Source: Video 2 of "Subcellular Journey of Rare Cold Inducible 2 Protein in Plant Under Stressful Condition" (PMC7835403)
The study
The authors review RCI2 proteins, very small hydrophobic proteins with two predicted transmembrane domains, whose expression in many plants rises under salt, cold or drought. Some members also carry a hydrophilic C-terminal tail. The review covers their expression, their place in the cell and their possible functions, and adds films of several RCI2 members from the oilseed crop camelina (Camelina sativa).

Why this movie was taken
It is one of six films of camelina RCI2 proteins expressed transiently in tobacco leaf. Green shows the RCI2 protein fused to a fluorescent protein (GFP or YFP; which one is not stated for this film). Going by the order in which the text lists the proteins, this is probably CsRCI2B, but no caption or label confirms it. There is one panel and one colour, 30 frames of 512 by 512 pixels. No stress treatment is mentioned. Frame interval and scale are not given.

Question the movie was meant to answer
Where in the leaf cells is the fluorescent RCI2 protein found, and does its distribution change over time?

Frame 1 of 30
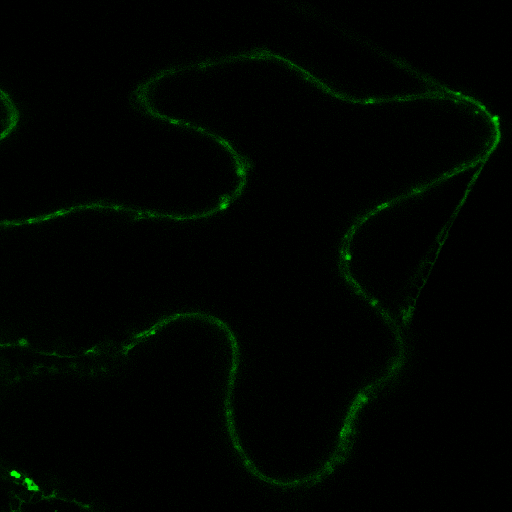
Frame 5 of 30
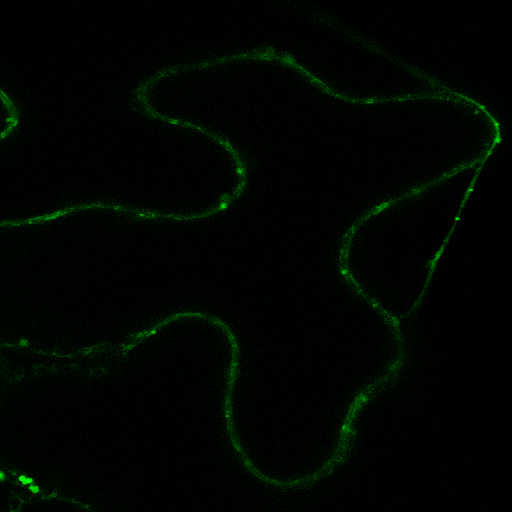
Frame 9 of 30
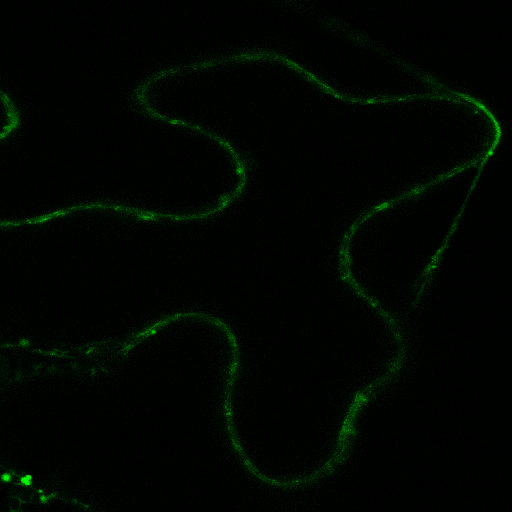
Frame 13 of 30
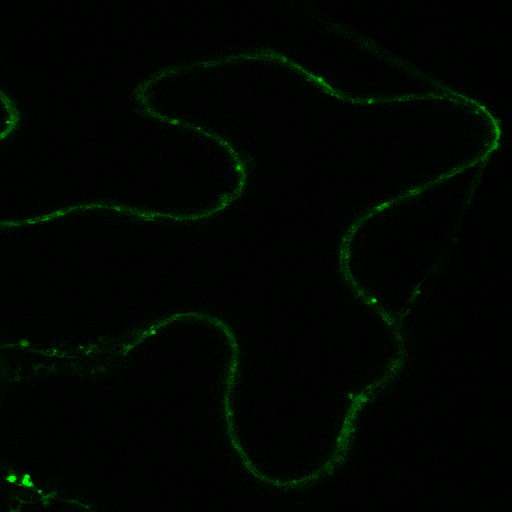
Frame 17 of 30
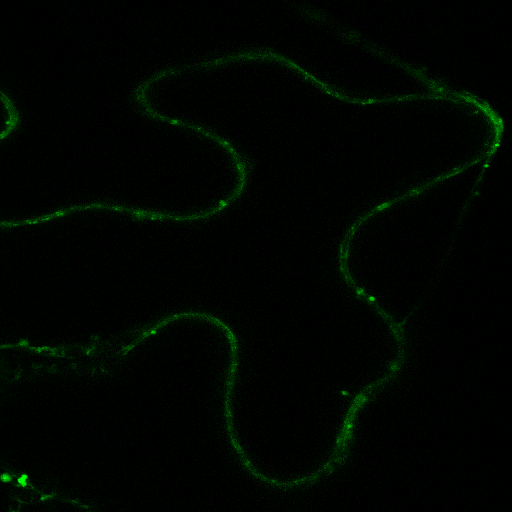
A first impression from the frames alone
Immobile paired RCI2 patches face each other across a shared wall. Frames: two short bars lie parallel on the two lines of the edge and keep their position and spacing for the whole film, while bodies and cytoplasm move past. Established: free Golgi and endosomes in leaf epidermis rarely stay still this long, while plasmodesmata and ER-plasma membrane contact sites are stationary. Inference: matched signal on both sides suggests a shared wall structure, such as a pit field, where a small two-helix membrane protein could be enriched. Two unrelated tethered organelles or a local fold of the plasma membrane are alternatives.

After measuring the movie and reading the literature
Stress protein marks matched fixed wall spots
In one film of a leaf, a tiny stress-induced membrane protein gathers in at least five pairs of fixed patches that lie across from each other on the wall between two cells, possibly where the cells are joined by channels, though no marker was used to test that.

What cannot be tested comes first: this film has one colour and no callose, plasmodesmal, ER or neutral membrane marker, so it cannot show why the patches are there.

What is seen is real. RCI2 proteins are tiny two-helix membrane proteins, and two Arabidopsis members are used as even plasma-membrane markers. Here one of them, probably CsRCI2B, gathers in short patches lying across from one another on a wall shared by two leaf epidermal cells. On the bay edge at least five pairs can be told apart: three of three profiled sites show two separate peaks across the wall, and two more are separated by their stagger along it. They persist in the median and minimum of 30 frames, while moving bodies leave slanted tracks. Drift and saturation are negligible. Two pairs are brighter than their flanks in every frame; two have a side that falls to or below its flank in at least one frame. At the strongest, signal summed across the wall rises about 2.5-fold.

Does pairing hold along the whole outline? Probably, but less firmly. Peaks on one side found partners for 28 of 48, against 16.5 expected and 25 at most after shifting. Single stretches were borderline. Static profiles correlate at 0.50-0.70, but a blurred strand, which has no facing membranes, scored 0.65 too, so that test is not specific. Bleed was about 13% for a resting body but larger in broad moving events.

Matching across a wall suggests a structure both cells share. Pit fields, clusters of plasmodesmata, are the leading candidate at about 45%: the nearest opened paper shows MCTPs enriched there in the same tissue, and elongated pit-field spots are known. Against it, a plain ER marker is not enriched at pit fields, several pairs are staggered, and one pair's sides did not vary together. The main rival is simply more membrane or cytoplasm at these points; free GFP is also beaded in the paper's control. Separate ER-plasma membrane contact sites, static in this tissue, are less likely.

None of five other films, of other family members, showed clearly resolved pairs (0 of 5), though zoom and label differ.

The source describes membrane label and moving vesicles, not fixed pairs; Figure 2 and both supplements add nothing on it. What is left as new is one film's set of fixed cross-wall pairs with an RCI2 protein. Selective recruitment to pit fields is untested; aniline blue with a neutral membrane marker would settle it.

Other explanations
1. More membrane or cytoplasm at the same place in both cells (bulge, fold, tilt, pocket), RCI2 passively following: about 32%. For: no neutral marker; free GFP is beaded along walls in the paper's control. Against: short bars with sharp ends, lasting the film, summed signal about 2.5-fold. Local wall width could not be tested.
2. ER-plasma membrane contact sites, separate in each cell: about 13%. For: static puncta with straight kymograph lines in N. benthamiana; stagger and no temporal covariation of one pair. Against: pooled peak matching above chance (28 against null maximum 25).
3. Tethered organelles on each side: about 6%. For: long-lived bodies exist (s=215; D s=30). Against: those are unpaired and brighter.
4. Bleed, drift, saturation or display: about 4% for the five pairs. Drift and saturation excluded; blur does not give two resolved or staggered peaks. Bleed could explain part of the wall-wide statistics.

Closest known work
Nearest: PMC6680132 (passages opened). Same tissue, ER-anchored MCTPs enriched and less mobile at pit fields, with markers; different protein; RFP-HDEL index below 1.
PMC6547045 (passages opened): static puncta at ER-PM contact sites in N. benthamiana; different proteins, no cross-wall pairing in passages read.
PMC12416715 (passages opened): BRK1-YFP spots at primary pit fields.
PMC10049917 (passages opened): plasmodesmal puncta in N. benthamiana; no RCI2/LTI6/PMP3 passage found.
PMC3080382 (searched inside): no match in main text; tables not searched.
PMC13754750 (passages opened): pea RCI2-GFP largely overlaps an ER marker.
PMC6288971 (passages opened): RCI2 family at plasma membrane, some internal.
PMC7835403, the source (opened).
Left as new: fixed cross-wall pairs with an RCI2 protein, in one film. Ten searches of open titles and abstracts (16, 17, 18, 22, 23, 24, 27, 28, 32, 33) found no paper placing RCI2 at pit fields.

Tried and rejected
Automatic tracing: included the strand (r=0.65, a negative control that failed) and had midline errors in videos 3, 5, 6; correlation is therefore supporting evidence only. Covariation of one pair r=-0.22. Fixed-window centroids are constrained by the window. Single-stretch peak matching is borderline. Split-half reproducibility of the static profile is 0.60-0.92, but 0.44 on one side of the bay. Wall thinning not testable where flanking lines merge. Spots at s=215 and D s=30 rejected as pairs.

